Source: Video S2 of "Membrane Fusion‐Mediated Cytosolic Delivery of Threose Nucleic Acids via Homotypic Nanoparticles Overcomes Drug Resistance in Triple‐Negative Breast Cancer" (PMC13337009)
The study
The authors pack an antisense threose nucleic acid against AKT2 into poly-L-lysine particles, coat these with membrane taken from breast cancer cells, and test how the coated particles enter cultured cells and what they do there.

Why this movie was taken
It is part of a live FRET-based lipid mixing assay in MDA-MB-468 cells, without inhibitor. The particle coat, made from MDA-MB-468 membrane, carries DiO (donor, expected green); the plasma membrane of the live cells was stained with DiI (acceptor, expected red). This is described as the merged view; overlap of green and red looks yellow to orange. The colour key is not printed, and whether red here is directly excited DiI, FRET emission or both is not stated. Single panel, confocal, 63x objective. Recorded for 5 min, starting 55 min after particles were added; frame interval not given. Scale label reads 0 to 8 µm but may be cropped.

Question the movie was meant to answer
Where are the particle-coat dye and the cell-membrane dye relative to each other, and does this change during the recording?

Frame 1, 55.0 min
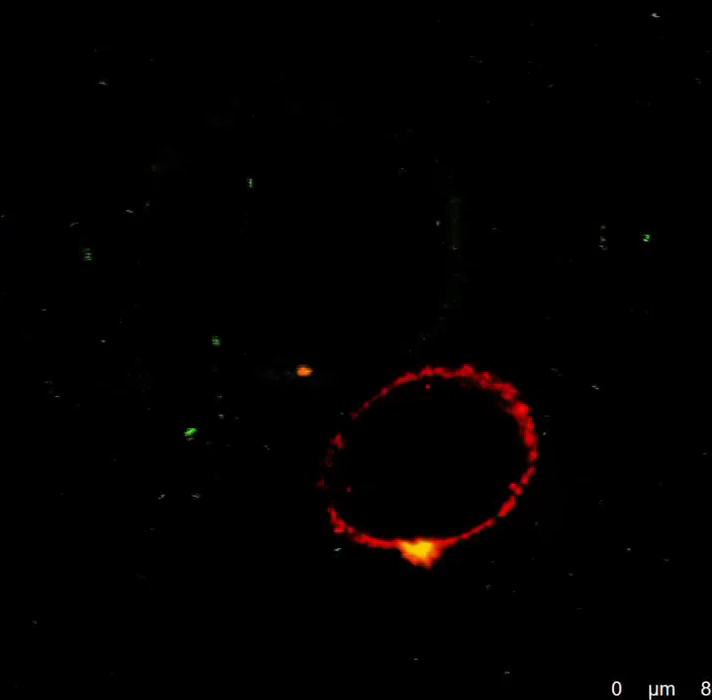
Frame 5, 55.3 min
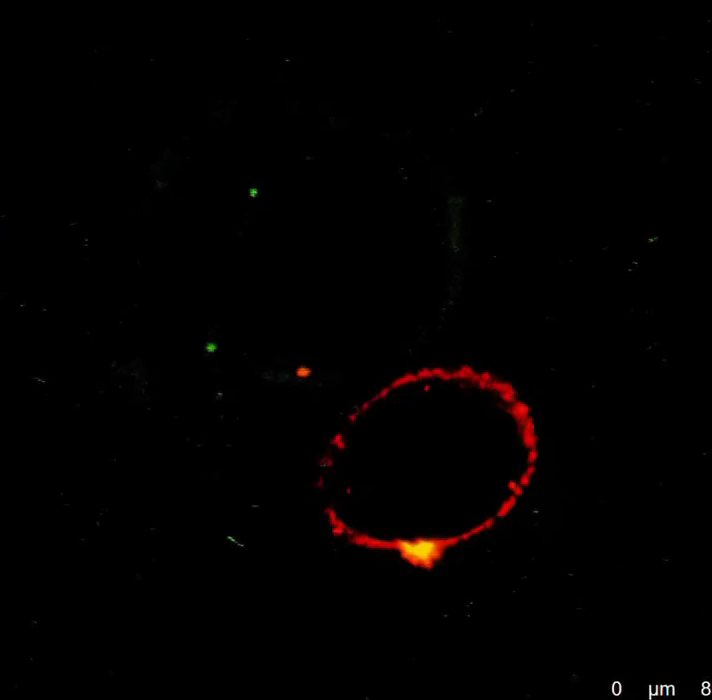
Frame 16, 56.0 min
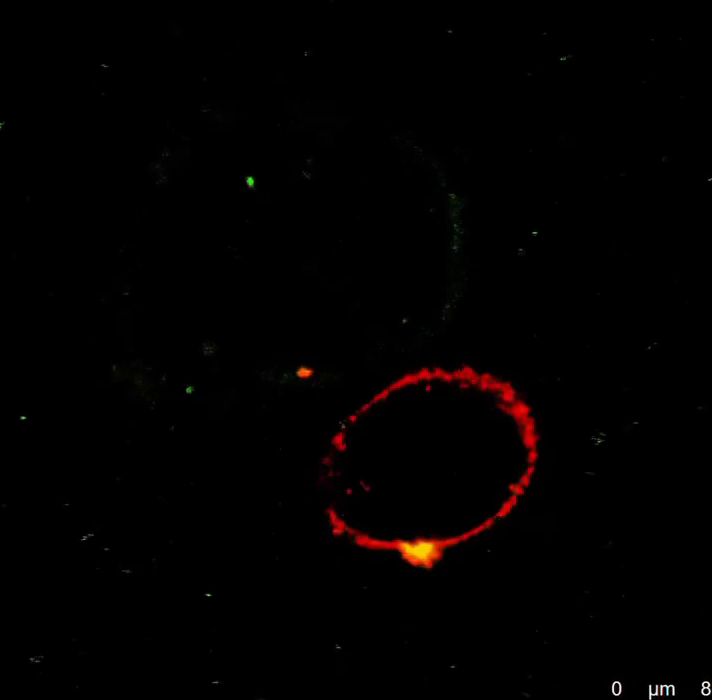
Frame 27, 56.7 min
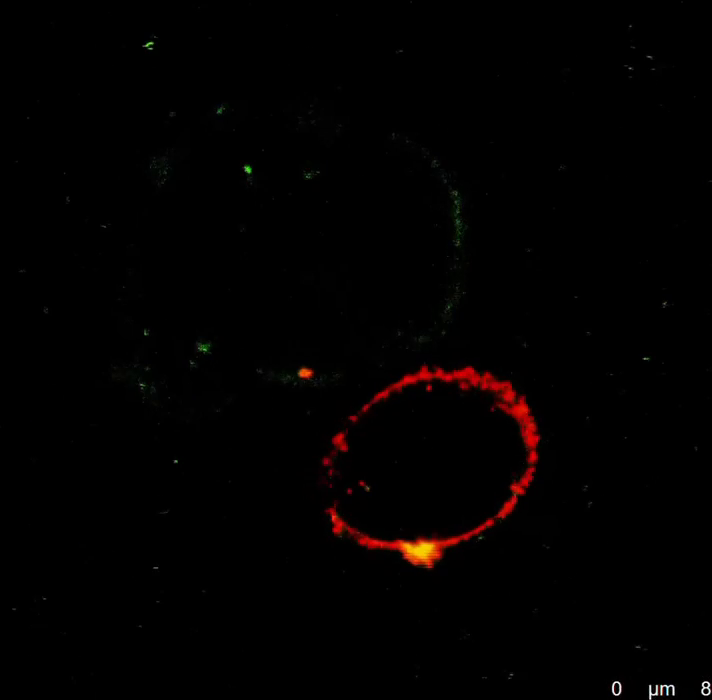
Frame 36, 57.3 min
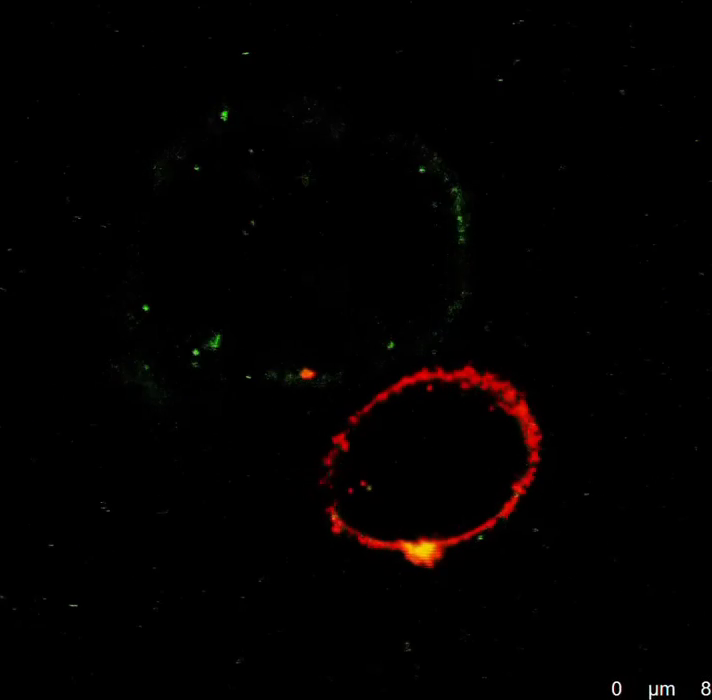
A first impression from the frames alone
Coat DiO becomes far more visible on the cell that carries almost no DiI. Seen: the neighbour is barely outlined at 55.0 min, and by 60.0 min DiO marks long edge stretches and many internal spots. Its touching or near-touching partner keeps a DiI-dominated rim with separate DiO specks. Established: DiI near DiO lowers donor emission by energy transfer, so coat dye can be hidden in a DiI-rich membrane. Inference: this pair may act as an accidental donor-only control, with similar coat delivery visible on one cell and quenched on the other. Alternatively, the cells may differ in uptake, surface state or membrane integrity. Weak bath staining of a whole outline is itself unexplained. A focus difference may contribute.

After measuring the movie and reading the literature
Particle dye builds up on both neighbouring cells
In one pair of touching cells, green dye from the particle coat builds up on the red-stained cell as well as on its almost unstained neighbour, ending 13 to 41 percent lower per edge on the red cell, and the movie cannot tell whether that gap is hidden dye or simply less dye.

The deciding tests, DiI bleaching and DiO lifetime, cannot be run here, and everything below rests on one pair of cells.

Two touching cells share a confocal field. One has a bright DiI membrane; its larger neighbour has almost none. The first reader saw coat DiO become far more visible on the neighbour and proposed that DiI hides it on the other cell.

The rise is real. The file holds nine distinct images, then black. Edge green on the DiI-poor cell goes from 1.1 to 31.7 while background stays flat, but the DiI-rich rim also goes from 2.8 to 28.4. Seen in green alone, both rims light up. At the end the DiI-rich rim carries 0.59-0.87 of its neighbour's DiO per edge length, over three tracings and two bleed corrections. Rim medians are 10.2 and 11.0. Much of the striking contrast is thus green on black against green on red. A modest deficit remains, and the neighbour has more internal spots (13 v 1) than its 2.8-fold larger area predicts. Early ratios cannot be used, because they change with the bleed correction. A common gain change is unlikely: off-cell specks do not brighten and the bleb dims.

Is the deficit hidden DiO? Movie S1, the FRET channel of the same field, rises from 0.00 to 8.8 on the DiI-rich rim and stays near zero on the neighbour's. That argues against DiO bleed-through, and the paper makes this point for DiI-lacking cells. Genuine sensitised emission implies some donor loss, but its size is unmeasured. DiO is not clearly lower in DiI-dense sectors (rho -0.20, p=0.38), yet this test would detect 40% quenching only 6% of the time. FRET-positive pixels have more DiO at lower DiI and no more at the highest (51 v 53), but FRET itself needs donor. In the MβCD movie on-rim green tends to be lower on DiI-rich cells (7 cells, rho -0.75, p=0.05). That favours an effect of DiI, or of cell state, without needing fusion.

I therefore read the pair as two cells gathering coat dye over the same minutes, with a gap of about 13-41% at the end whose cause is open: load, cell state, optical section or partial quenching. Near-total hiding is unlikely unless the DiI-rich cell received much more coat. Lipophilic dye can also reach cells without vesicles (PMC5699187), so DiO on an edge is not itself fusion.

Limits: compressed 8-bit overlay, unknown gain, registration r=0.62, Fig. 6 not viewable. The control idea is the source's; the donor comparison is a small, unresolved addition.

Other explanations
1) DiO partly hidden by DiI (first reader), about 25%. For: FRET is confined to DiI-bearing structures; 13-41% DiO shortfall on the DiI-rich rim; S4 trend; FRET+ pixels at high DiI show no DiO excess. Against: no excess loss where DiI is denser (rho -0.20 by sector, +0.17 by pixel, low power); the S4 trend occurs where fusion is said to be blocked. Near-total hiding is unlikely, because the DiI-rich rim shows 59-87% of the neighbour's DiO, unless it received much more coat.
2) True and substantial difference in uptake, surface or viability, about 20%. For: patchy thick DiO edge, more internal spots, and unexplained lack of DiI on the poor cell. Against: both courses rise together. Untested: no viability dye.
3) Focus or gain change as the main cause, about 5%. For: rich-rim red also rises 60 to 103. Against: rim radius stable (92-94 px); off-cell specks do not brighten (median 77 to 66) and the bleb dims (green 34 to 21).
4) Free DiO or dye exchange without fusion supplying both rims: compatible with all of these, untested.

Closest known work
Nearest: PMC13337009 (source, opened): no FRET in DiI-lacking cells despite particle binding. Left as new: only the donor-channel comparison between the two cells (59-87%), in one pair, cause unknown.
PMC12590531 (opened, passages): cubosome fusion with CHO cells by FRET; both dyes in the particle, so fusion lowers FRET; no labelled/unlabelled cell pair.
PMC5699187 (opened, passages): lipophilic dye reaches cells from protein and lipoprotein without vesicles; not FRET.
PMC11510153 (opened, passages): fusogenic liposomes in live cells; no comparable pair.
PMC11783621 (abstract only): carbocyanine FRET for lipid nanoparticle integrity.

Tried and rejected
Claim that the rich/poor ratio rises: withdrawn, depends on bleed correction. Sector test as evidence against quenching: downgraded, low power. 'Differences of at most two-fold' at all times: withdrawn; the first scheme gave 0.18 at image 3 and 0.30-0.33 at image 5. First S4 ring fit misplaced and discarded, redone. First S1 analysis ran out of memory. Opaque overlay in S4 rejected: 796 of 6,975 pixels with R>150 have G>80. Seven literature searches found no closer case.

